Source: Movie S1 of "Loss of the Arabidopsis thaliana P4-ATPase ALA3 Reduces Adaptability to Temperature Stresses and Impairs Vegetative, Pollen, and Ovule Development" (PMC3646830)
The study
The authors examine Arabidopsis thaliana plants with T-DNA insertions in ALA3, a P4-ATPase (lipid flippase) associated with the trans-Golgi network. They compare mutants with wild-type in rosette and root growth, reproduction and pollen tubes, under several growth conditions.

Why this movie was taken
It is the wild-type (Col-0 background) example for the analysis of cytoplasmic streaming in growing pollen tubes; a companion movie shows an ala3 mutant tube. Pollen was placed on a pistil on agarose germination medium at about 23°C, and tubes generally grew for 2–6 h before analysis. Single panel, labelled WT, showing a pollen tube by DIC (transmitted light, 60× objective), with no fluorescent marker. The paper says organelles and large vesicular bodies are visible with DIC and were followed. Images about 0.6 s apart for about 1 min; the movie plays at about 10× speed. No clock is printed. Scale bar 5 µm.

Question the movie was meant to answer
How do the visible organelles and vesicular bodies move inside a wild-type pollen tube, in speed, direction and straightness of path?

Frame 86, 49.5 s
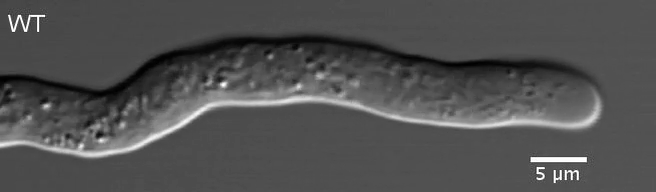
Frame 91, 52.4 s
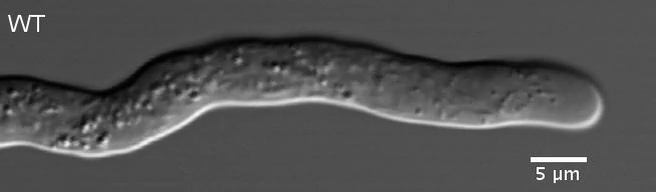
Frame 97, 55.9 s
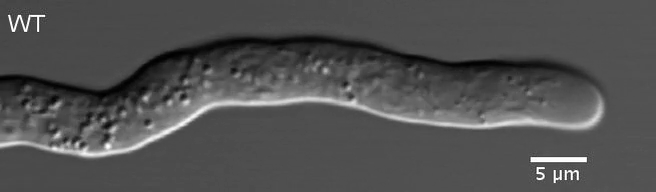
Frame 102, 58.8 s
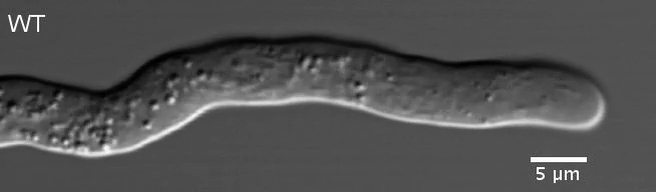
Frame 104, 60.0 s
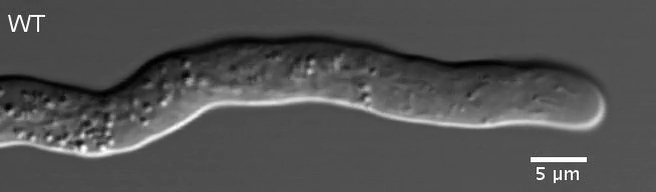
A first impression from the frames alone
Small bodies carry thin tipward tails, and the streaks form a funnel converging on rearward-moving bodies. Seen: at 54.8 s a small body has a thin straight streak on its tipward side. At 55.9-56.5 s a streak about 3 µm long runs from one body obliquely toward the apical shoulder, and a second, fainter streak runs tipward from another body toward the opposite flank, so the pair opens toward the tip. At 60.0 s two bodies each again have a tipward tail. A similar oblique line without a clear head appears at 14.0-15.1 s. Established: in other pollen tubes the reverse fountain bends traffic inward near the apex, where actin forms a fringe or funnel. Inference: the tails could be membrane tubules (ER or vacuolar) pulled from the apex, elongated mitochondria, or material lined up on converging actin tracks. If heads move along the lines, DIC is showing the return path itself.

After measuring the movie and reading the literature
One body trails a lengthening strand near tip
Thin streaks near the tip of this pollen tube are real, and one moving body seems to trail a strand that lengthens to about 3.6 micrometres, but tails are not a general feature of the bodies and the streaks do not clearly form a funnel.

Against the idea first: tails are not a general feature. In this one wild-type tube, 8.3% of 181 body-frames near the tip have a strong tipward streak, against 9.0±2.1% at the same places in other frames. For the 49 rearward-moving ones it is 8% against 7±4%. Tails planted on 10% of bodies would have shown (z 4.6). The ala3 tube shows no excess either (22.7% against 27.6±3.1%, 233 body-frames). The funnel also fails: streaks in the upper and lower halves lean the same way, although DIC hides lines along its shear direction, so this is a weak negative.

The streaks themselves are real. They are 13-31 grey levels strong where the empty clear zone gives a median of 1.7, and they last for several frames away from earlier head positions. Most are on their own: 200 of 259 detections have no compact body on their line.

Of three bodies examined, one is interesting. Body A carries a short tipward rod in frames 90-95. The rod then shifts sideways or is replaced at frame 96. As A runs back at 0.8-1.7 µm/s, a streak can be followed from beside the body to its far end, 2.2, 2.5, 3.6 and 3.6 µm away in frames 96-99. At frame 100 only weak signal remains near A and a short thick rod is left 1.5 µm behind. This looks like a strand drawn out and let go, but also fits one or two separate rods moving in line. Against a pulled strand, the last micrometre of travel brought no further lengthening. Body B has a stronger rearward than tipward streak, and moves tipward at frame 100, though a double tipward streak is visible at frames 103-104. Body C's streak was there before its head came into view.

Seen: streaks, the lengthening, the separation. Untested: attachment, force, organelle identity and actin; there is no marker and only 0.58 s sampling.

Organelles turning back beneath the clear zone is established (PMC7744591, PMC6321563), and plant ER can be drawn out by a moved organelle (PMC4033215). What would be new is one tailed body in DIC. The source paper follows round vesicles for speed and straightness (Fig. 6), and I found nothing on streaks. I rate chance alignment the best general account (about 80%) and a pulled strand on body A about 30-35%. An ER or mitochondrial marker at 5-10 frames/s would decide it.

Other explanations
(1) Strand pulled by A, about 35% for this event: for, the streak's rear end follows the head over 4 frames, distance grows 2.2 to 3.6 µm (1.45 µm) as the head retreats 1.1 µm by f98, and a short thick rod is left at f100, as if a strand let go; against, from f98 to f99 the head moved 1.0 µm with no net lengthening, the far end shifted both tipward and rearward, the streak is offset about 0.8 µm from the head at f96, and it is one event.
(2) Separate rods aligned with A, about 50% for this event: for, pieces lie at different places at f100 and streaks without heads are common (200/259); against, the near-continuous link in f97-99.
(3) Actin track or material along it, i.e. the return path, about 10%: for, A at f99 (511,90) lies about on the backward extension of the f98 streak; against, at x541-546 A had passed at y94-95, about 0.8 µm from the streak, B reverses, and no actin marker.
(4) Compression ghost or blur, about 5%: for, lossy file with jagged edges; against, streaks are off previous head positions, last several frames, and exceed noise.
Funnel: not supported, not excluded; DIC hides lines along its shear axis (established), so one arm could be missed.

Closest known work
Nearest opened: PMC7744591 (review, passages read): reverse-fountain streaming; large endosomes reverse at the subapex and go back along inner actin. Same place and direction as A; left as new is only the tail on one body in DIC. PMC6321563 (review, passages read): subapical actin collar, mesh, funnel or fringe where larger organelles reverse; no DIC tails. PMC4033215 (passages read): plant ER tubules grow and shrink, and a laser-trapped Golgi body can remodel attached ER; same kind of dragged strand, other cell type and forced. PMC3073945 (passages read): cites mitochondrial streaming in Arabidopsis pollen tubes; no tip rods in the passages read. PMC9763403 (passages searched): nothing matching. PMC5815851 (opening seen in search only): stromules correlate with chloroplast movement direction, other cell type.

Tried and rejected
A first population test with random-position controls gave a tipward excess nearest the WT tip (40.8 versus 29.4, n=52); it disappeared with time-shuffled controls, so it is read as the ragged clear-zone edge (inference). A check still had small non-significant differences either way (4.1-5.0 µm: 36.3 versus 34.7±1.8; 5.0-5.9 µm: 44.2 versus 47.3±2.1). My first view that A's tail was merely a passing rod was weakened by the profile in a check and is narrowed here. Earlier count '97% of frames have streaks' included streaks with heads and was replaced by 200/259 without one; that rule depends on chosen thresholds. Mirror-funnel test negative, limited by DIC shear. No repeated frames. Drift: y under 1 px; x drift could not be measured on a straight wall. A check failed and was rerun as a check.

